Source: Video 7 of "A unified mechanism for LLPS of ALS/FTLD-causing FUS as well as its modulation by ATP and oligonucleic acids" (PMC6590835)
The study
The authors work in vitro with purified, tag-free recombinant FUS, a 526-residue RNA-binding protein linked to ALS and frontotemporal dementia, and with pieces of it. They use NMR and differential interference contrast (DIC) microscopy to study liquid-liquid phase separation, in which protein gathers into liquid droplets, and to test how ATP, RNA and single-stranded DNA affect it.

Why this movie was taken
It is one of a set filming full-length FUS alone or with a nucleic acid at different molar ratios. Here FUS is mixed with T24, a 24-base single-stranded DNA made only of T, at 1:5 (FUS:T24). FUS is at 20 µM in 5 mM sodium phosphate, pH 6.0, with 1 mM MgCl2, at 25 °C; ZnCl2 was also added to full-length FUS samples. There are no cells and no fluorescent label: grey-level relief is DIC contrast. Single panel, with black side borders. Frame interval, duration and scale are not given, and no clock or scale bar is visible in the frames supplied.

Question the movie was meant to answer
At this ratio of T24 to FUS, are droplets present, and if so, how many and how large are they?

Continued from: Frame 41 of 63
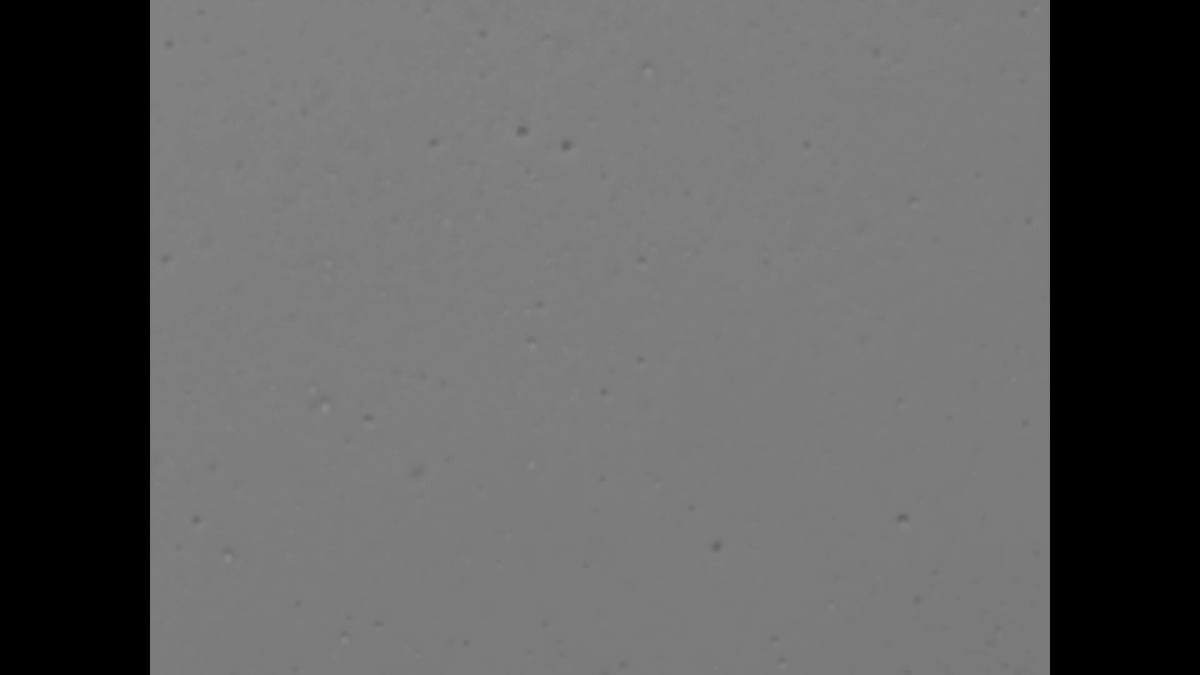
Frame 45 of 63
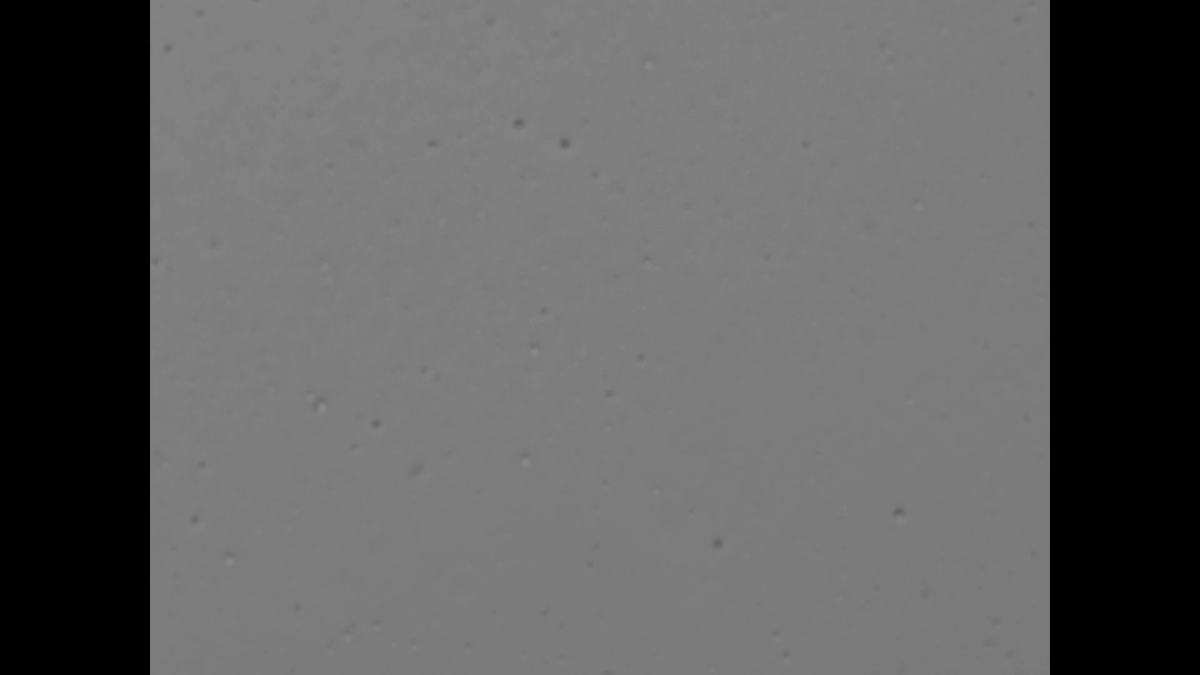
The FUS–T24 droplets are still diffusing independently, and the condensed material shows no visible gain or loss. Left of centre, a small faint body moves close to a larger droplet, and the two can still be told apart. On its other flank a second, blurred dark body closes in until its edge runs into the larger droplet's dark rim. Both are near approaches, but the blur of the second suggests a different depth, so they do not yet show whether FUS droplets merge on contact. The larger droplet and its other neighbour, to the right, meanwhile move clearly apart.

The upper pair widens slightly and tilts back away from horizontal, while the two small bodies near the centre keep about the same gap. These mixed outcomes again need no common force.

A blur at the upper left becomes a compact dark spot, probably by entering focus rather than nucleating, and a droplet at the left border drifts toward leaving view. Fivefold T24 therefore still leaves a sparse, persistent droplet population, though the cause of that persistence remains untested.

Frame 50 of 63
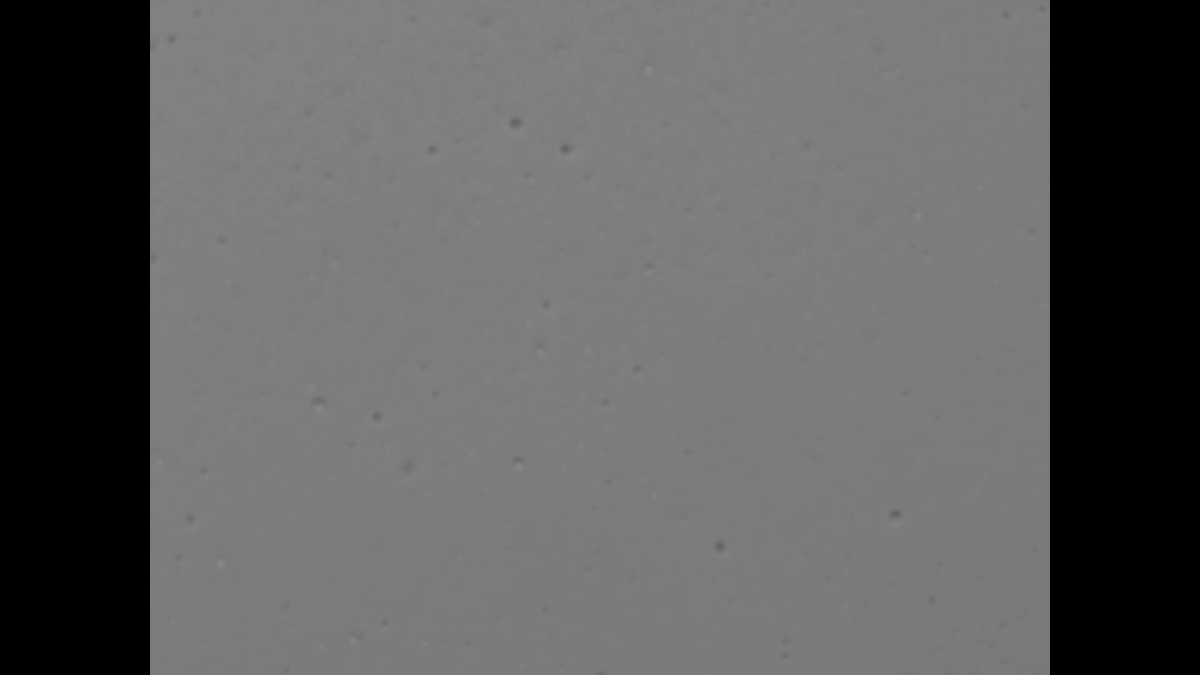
The FUS–T24 droplets keep diffusing without any clear fusion, growth or dissolution. The small faint body that had come close to a larger droplet left of centre is now slightly farther from it, and both remain distinct. The blurred dark body on that droplet's other flank, however, can no longer be distinguished from about frame 47. The larger droplet is not visibly bigger afterwards, so the blurred body may have slipped away in depth, or merged while adding too little material to see. Nothing here decides between these.

The two faint spots left of centre roughly double their gap, and the upper pair widens to a maximum near frame 47 and then closes partway, while two small bodies near the lower right border draw closer without touching. These mixed changes still fit independent Brownian steps.

Two droplets near the centre swap a bright spot for a darker edge, and one at the lower left fades, as expected from movement through focus rather than protein exchange. The in-focus droplets keep their sizes, so ripening remains undetectable. Excess T24 probably still limits bridging between FUS molecules, but this stretch adds no direct test of that.

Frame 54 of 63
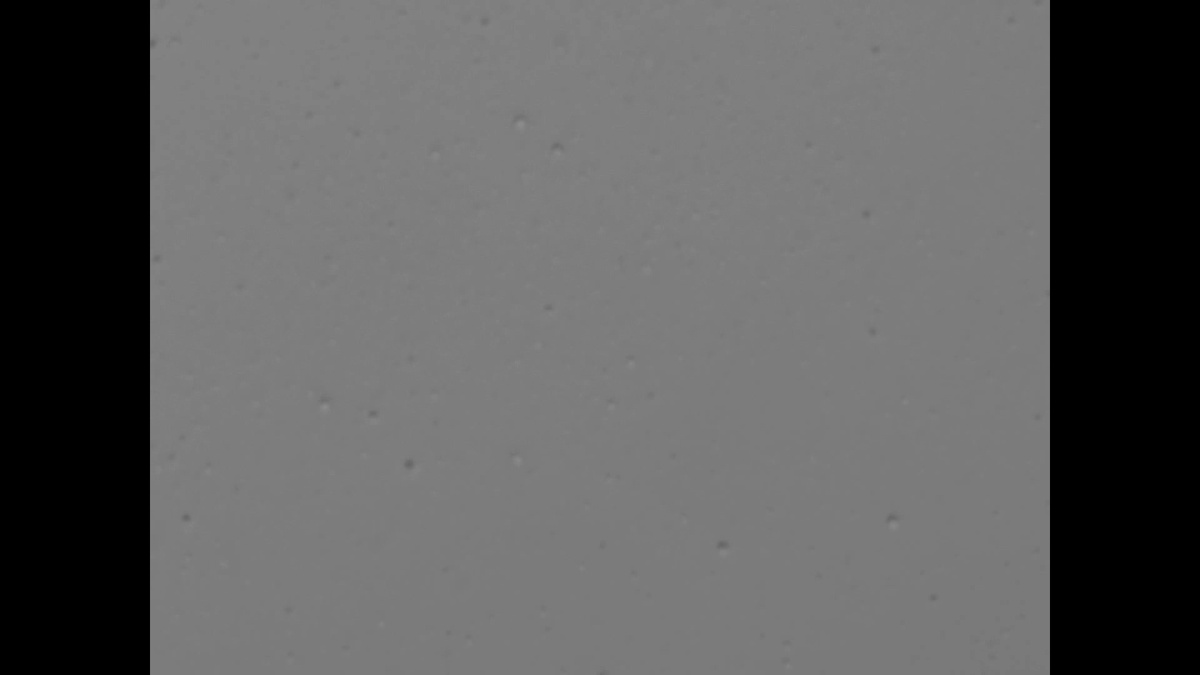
The FUS–T24 droplets remain dispersed, with neighbours approaching but not merging. The upper pair closes its gap by about a fifth, reversing its recent widening, and two larger droplets left of centre also move closer, while the two small bodies near the lower right border move apart again. These mixed steps still fit independent diffusion.

From about frame 52, and most sharply at frame 53, many droplets change contrast the same way: the upper pair and the smaller body to its left turn from dark spots toward paired edges or pale spots. In that same frame three broad blurs, one left of centre and two at mid-right, become compact and dark. All three blurs were already there beforehand, so these are existing bodies brought into focus and not newly nucleated droplets. So sudden and shared a shift points to a change of focal plane; the droplets could hardly all sink or rise together between two frames. Sampling a different depth reveals more sparse bodies, not dense hidden droplets, consistent with limited FUS condensation in excess T24.

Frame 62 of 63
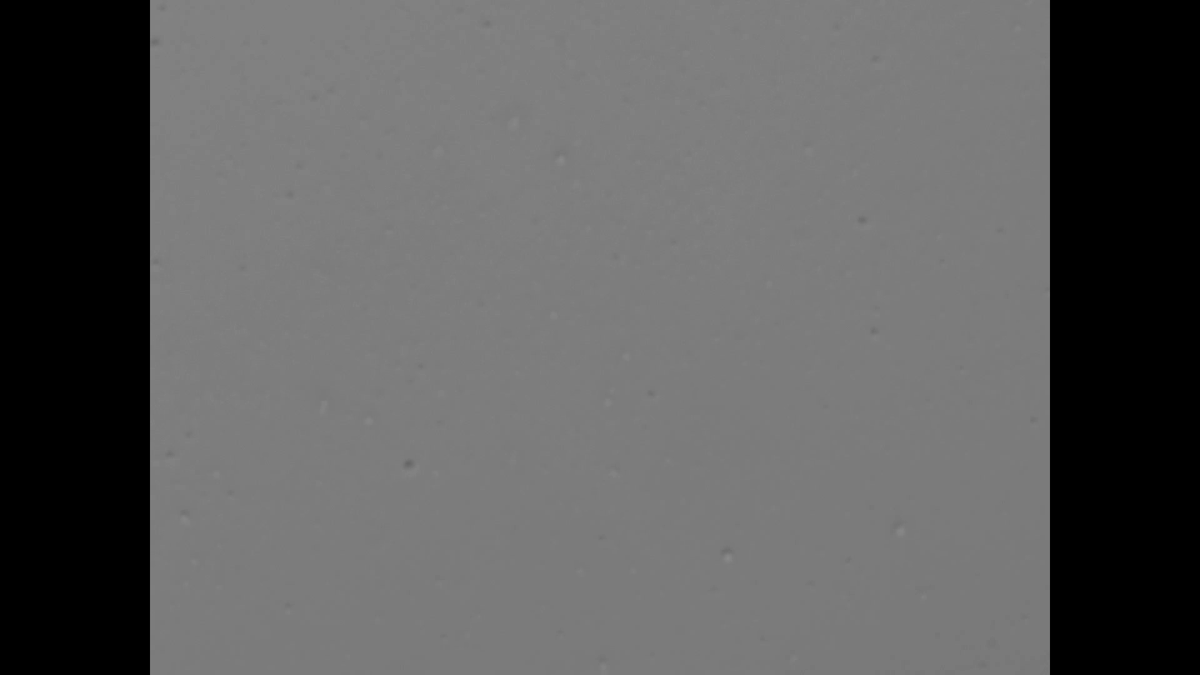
The FUS–T24 droplets drift further out of focus together, and this explains their fading better than dissolution does. The left member of the upper pair and the larger droplet left of centre dim gradually to pale blurs, several dark bodies turn into pale spots or paired edges, and one below the centre fades to a trace. The three bodies that had sharpened stay compact and dark, and begin to gain a pale lower edge, the same dark-then-paired order that the others went through before turning pale. That shared sequence, met earlier or later according to depth, fits continued focal drift or collective settling. Some protein loss from the faded bodies cannot be excluded.

Diffusion continues without fusion: the upper pair's gap widens by nearly a third, reversing its last approach, while the two small bodies near the centre keep roughly theirs.

At 1:5, then, FUS forms only a sparse population of small droplets, with no visible growth or clear coalescence. Excess T24 probably saturates its arginine-rich sites and limits bridging, but this movie alone cannot show that mechanism or prove that every body is liquid.

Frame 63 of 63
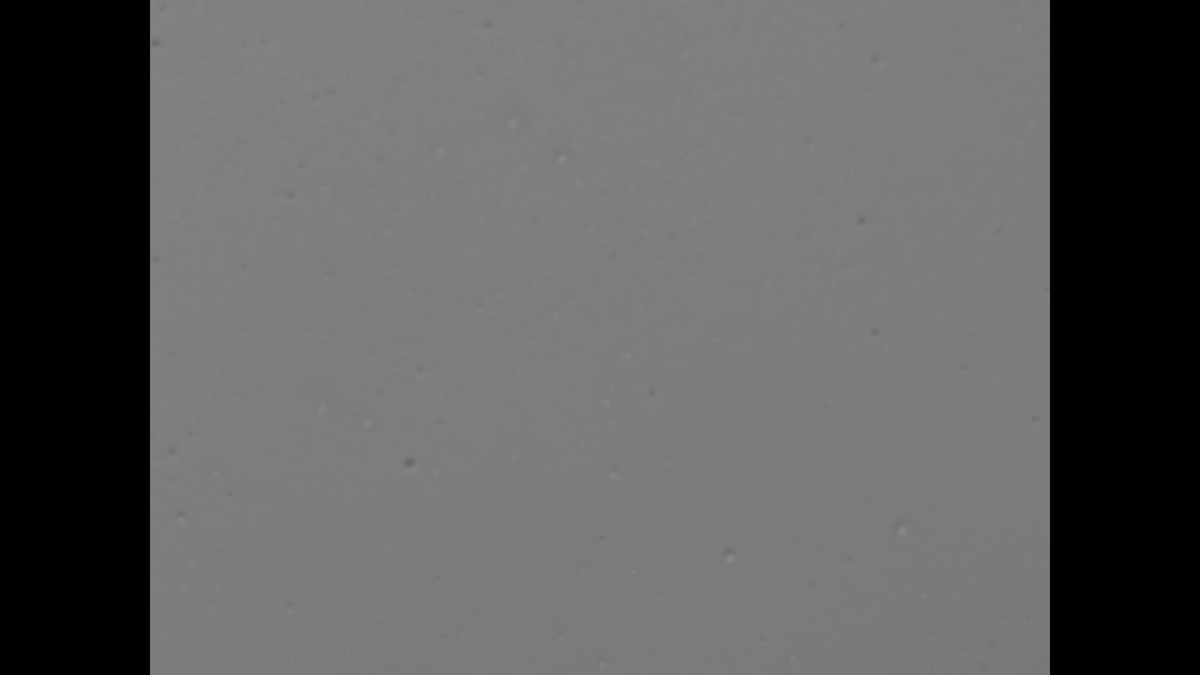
The FUS–T24 droplets end the movie as they have been throughout: sparse, small and diffusing, with no visible fusion, growth or dissolution in this last step. The upper pair and the two small bodies near the centre each widen only slightly, and other droplets take small steps in differing directions, no more than ordinary Brownian jitter. The pale bodies stay pale and the compact dark ones stay dark, so the late focal shift adds little here.

The answer at 1:5 is therefore a few dozen distinct small droplets in a mostly uniform solution. The companion movie at 1:1 T24 shows far more and larger droplets in the same field format, so the step from one to five strands per FUS goes with much less condensed material. Excess T24 probably keeps most FUS dissolved by occupying its binding sites, but images at two ratios show the difference, not the sites responsible.

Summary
In other work, FUS condenses through many weak contacts among its tyrosines, arginine-rich RGG regions and folded nucleic-acid-binding domains. Telomeric single-stranded DNA strongly enhanced condensation of full-length FUS at 1:1, while at 1:5 to 1:10 the NMR signals lost at 1:1 returned; T24 bound the arginine-rich C-terminal region much as the telomeric strand did [PMC11346406]. Excess T24 therefore probably occupies FUS binding sites and favours dissolved complexes. Here, with five T24 strands per FUS, the mixture stays mostly uniform and holds a sparse set of small, round bodies, probably FUS-rich droplets.

From frame 1 to about frame 51, the bodies that stay in focus keep similar sizes while diffusing. Their mean squared displacement rises in proportion to elapsed frames (about 0.4% of the field width per frame step, root mean square), with no sustained drift, as free Brownian motion predicts. Two small bodies left of centre come together, overlap around frames 20–23 and part again. The upper pair ends more than three times as far apart as it began, despite several reversals. From about frame 52, most sharply at frame 53, many bodies turn from dark to pale while three existing blurs sharpen; a focal shift explains this better than dissolution. No net condensation, growth or ripening is visible. The frame interval is unknown, so rates per second cannot be given.

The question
Yes, droplets are probably present, but they are few and small. Frames 1–50 show roughly two to four dozen distinct bodies, depending on how faint a body is counted, plus fainter ones that cannot be counted reliably. Most are only about one percent of the field width or less, and none clearly enlarges. Later frames show fewer dark bodies, but the changed focus makes that count a poor comparison.

Beside the companion movies, the answer is clearer. With T24 at 1:1, in the same field format, bodies are two to three times as numerous, typically more than twice as wide, and cover at least ten times the area. FUS alone shows fewer small bodies but several much larger ones. The pattern fits enhancement at 1:1 and loss by 1:5, assuming equal magnification for the two T24 movies; the FUS-alone movie is framed differently, so its sizes compare less safely. Without a scale bar there are no absolute sizes, and without a clear fusion the movie cannot prove the bodies are liquid.

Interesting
First, a few bodies persist despite fivefold T24 (frames 1–50). They could be droplets in equilibrium with solution, slowly dissolving remnants, or aggregates. I am confident of the persistence, not the cause. Longer recording, T24 added at different times, and photobleaching of labelled FUS and T24 would separate these.

Second, two small bodies approach, overlap and separate (frames 11–29) without lasting fusion. They may have crossed at different depths, or touched without merging; staying close for about a dozen frames is somewhat long for chance, so brief adhesion is possible. In another encounter a blurred body reaches a larger droplet left of centre and is lost from view by about frame 47, with no visible enlargement, so a small fusion there cannot be excluded. Negative charge from surface T24 might resist merging, but that is a guess. Optical tweezers could force contact, with zeta-potential measurements and added salt testing charge.

Third, one body left of centre is compact at first, blurs by about frame 11, stays blurred to frame 52 and sharpens in one step at frame 53. It probably moved in depth early and the focus then caught up with it; it wanders sideways like its neighbours, so it is not stuck to a surface. I am fairly sure of the depth difference. Timed z-stacks with three-dimensional tracking would test this.

